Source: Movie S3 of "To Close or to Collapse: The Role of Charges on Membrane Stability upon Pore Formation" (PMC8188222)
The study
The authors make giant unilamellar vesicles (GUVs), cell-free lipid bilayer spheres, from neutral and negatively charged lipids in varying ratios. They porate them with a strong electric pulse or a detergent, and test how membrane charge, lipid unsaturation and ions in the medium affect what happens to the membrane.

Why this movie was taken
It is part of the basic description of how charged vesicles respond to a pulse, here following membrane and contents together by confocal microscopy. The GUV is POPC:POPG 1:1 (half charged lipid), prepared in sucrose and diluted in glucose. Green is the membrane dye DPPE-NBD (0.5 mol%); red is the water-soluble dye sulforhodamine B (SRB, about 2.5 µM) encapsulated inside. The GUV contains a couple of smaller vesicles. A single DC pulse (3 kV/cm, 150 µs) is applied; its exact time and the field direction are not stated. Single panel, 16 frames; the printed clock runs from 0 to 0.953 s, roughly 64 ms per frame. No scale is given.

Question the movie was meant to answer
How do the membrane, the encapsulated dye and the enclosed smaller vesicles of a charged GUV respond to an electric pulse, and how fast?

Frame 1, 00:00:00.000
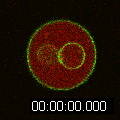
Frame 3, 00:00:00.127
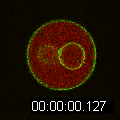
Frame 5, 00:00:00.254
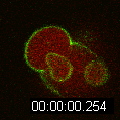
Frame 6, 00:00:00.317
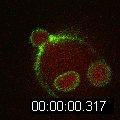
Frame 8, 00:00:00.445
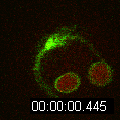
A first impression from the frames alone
A wide-open cap stays rounded and shrinks almost self-similarly, as if the rim itself supplies the pull. Frames: with a mouth most of the cap's own width, the remaining membrane is still smooth and round at 0.254 s, and a much smaller bud of similar shape is seen at 0.317 s. By eye the remnant loses a broadly similar width in each interval until it is gone. Established: opening a pore relaxes membrane tension, and edge tension then tends to close it, so tension present before the pulse should fade as the pore widens. Inference: turning flat membrane into tubules or fragments at the rim may keep pulling on the cap, so shedding would drive the opening and not only follow from it. Only two intermediate shapes are available, each scanned line by line.

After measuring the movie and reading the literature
Bursting vesicle stays round while its rim recedes
After a charged lipid vesicle is punctured electrically, the part that is left stays round while membrane at the hole's edge is turned into tubes, and in one of two faster movies that edge recedes with no sign of slowing; this fits the idea, already in print, that the edge itself drives the opening, but the force was not tested.

The decisive tests, a decaying-tension fit against a constant rim force and a series over charge, salt and tension, were not run or are impossible with these movies. So the mechanism is inferred.

When a charged lipid vesicle is porated by an electric pulse, its pore sometimes never closes. The first reader noticed that the remainder stays round, and asked whether the rim, by turning membrane into tubes, supplies the pull.

The remnant is a clean circular cap in both available frames, with a mouth about 0.85 and 0.74 of its own radius. Each frame is scanned line by line, and two shapes decide little. Two faster movies of other vesicles help. Round caps appear in 3 of 3 electric bursts.

Self-similar shrinkage holds in 1 of 2 testable bursts. In S1, at 2 ms per frame, the mouth grows from a third of the cap radius to all of it and shrinkage accelerates. In S2 the cap stays near hemispherical after 109 ms.

The more telling quantity is area lost per time per rim length. In S1 it is about 0.6 um/ms with no net decay, with a mid-burst hump, while area falls some thirteenfold. This holds at rim thresholds of 22 and above; at the lowest threshold, which I judged misplaced, it decays. In S2 it is about 0.2 um/ms and falls 16-20% over an eightfold area loss. Shrinkage slows further after 230 ms, in frames confounded by another vesicle. So steady speed is seen in 1 of 2.

Fading tension alone is unlikely: a bilayer's few per cent of stretch (established) cannot pay for losing over 90% of its area. Under detergent the rim advances in S6 while the outline keeps its size, S7 looking similar, though detergent is a confounder. Against a universal rim drive, S4, of the same mixture, keeps an open pore without bursting. Roundness itself is weak evidence, and lowered edge tension cannot be separated from tubulation.

The idea is not new. The source paper says tubes start at the rim and that curvature terms presumably drive the conversion, with an energy criterion; Fig. S1B shows this sequence. A 2024 oxidation study tracks cap radius and pore angle, neglects stretching after opening, and models tubulating bursts as driven by spontaneous curvature. What is left is a modest rim-speed measurement in two vesicles, flat in one.

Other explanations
1. Membrane tension present before or set by the pulse drives opening and fades. Against: no net decay in S1, accelerating cap shrinkage, area lost far beyond elastic stretch. For: it surely starts the pore; S2 slows. As main driver 0.1.

2. Lowered or negative edge tension, without tubulation being the force. Paper: ~20 pN, positive, in resealing vesicles, with lower values suggested for bursting ones. These movies cannot separate it from tubulation. As main driver 0.15.

3. Roundness carries no information on the driver, since any cap losing area around trapped fluid is taut. Compatible with the best explanation; about 0.5 that roundness alone is uninformative.

4. Scan or measurement artefact. Affects the two main-movie shapes and the choice of S1 threshold; round caps also appear in the fast camera movies S1 and S2. For roundness 0.03; for the flat S1 speed 0.15.

5. Rolling (curling) of the rim. S2 shows threads, not an obvious bright roll. 0.05.

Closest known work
PMC11481189 (opened), the nearest. Same: open spherical cap of radius R and pore angle alpha followed over time; a 'no-curling' mode with tubules sprouting from the rim, predominantly within ~100 ms; stretching energy neglected after opening; spontaneous curvature drives opening against viscous loss; explicitly likened to electroporation bursts. Differs: oxidation trigger; the passages read do not give rim speed per rim length or a comparison with floppy detergent bursts (its supplement was not read).

PMC8188222 (source, opened): same mechanism proposed energetically; no full-burst kinetics found.

PMC10919074 (opened by keyword): charge asymmetry raises bursting and lowers edge tension; spontaneous curvature suggested; no cap kinetics in passages read.

PMC6081385 (abstract only): inward tubes and leaflet asymmetry in charged electroformed GUVs.

PMC5824807 (abstract only): red-cell membrane rupture and vesiculation in malaria gametocyte egress; distant analogue.

Left as new: a rim-speed measurement in two vesicles, flat in one of them.

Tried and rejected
'Almost self-similar' as a rule: fails in S1 (ratio 0.3 to 1.0), holds in S2 after 109 ms. A constant rim speed for both bursts: narrowed to S1, since S2 slows. Late S2 frames: not used, because of the unrelated small vesicle and the focus change; this also leaves out the strongest slowing. S1 thresholds 14 and 18: set aside because the mouth edge looks misplaced and speed is noisy, a choice made after seeing results; at 14 the speed decays. Circle fits of main frames 3-4: rejected, visibly off. S6 absolute times: not used; the caption puts the pore at 12.5 ms in a slowed movie, while its stamps show a halo gap after about 1.2-1.4 s. Force values: not reported, as orifice formulas fail for so wide a mouth. S4 and S7: judged by eye only.

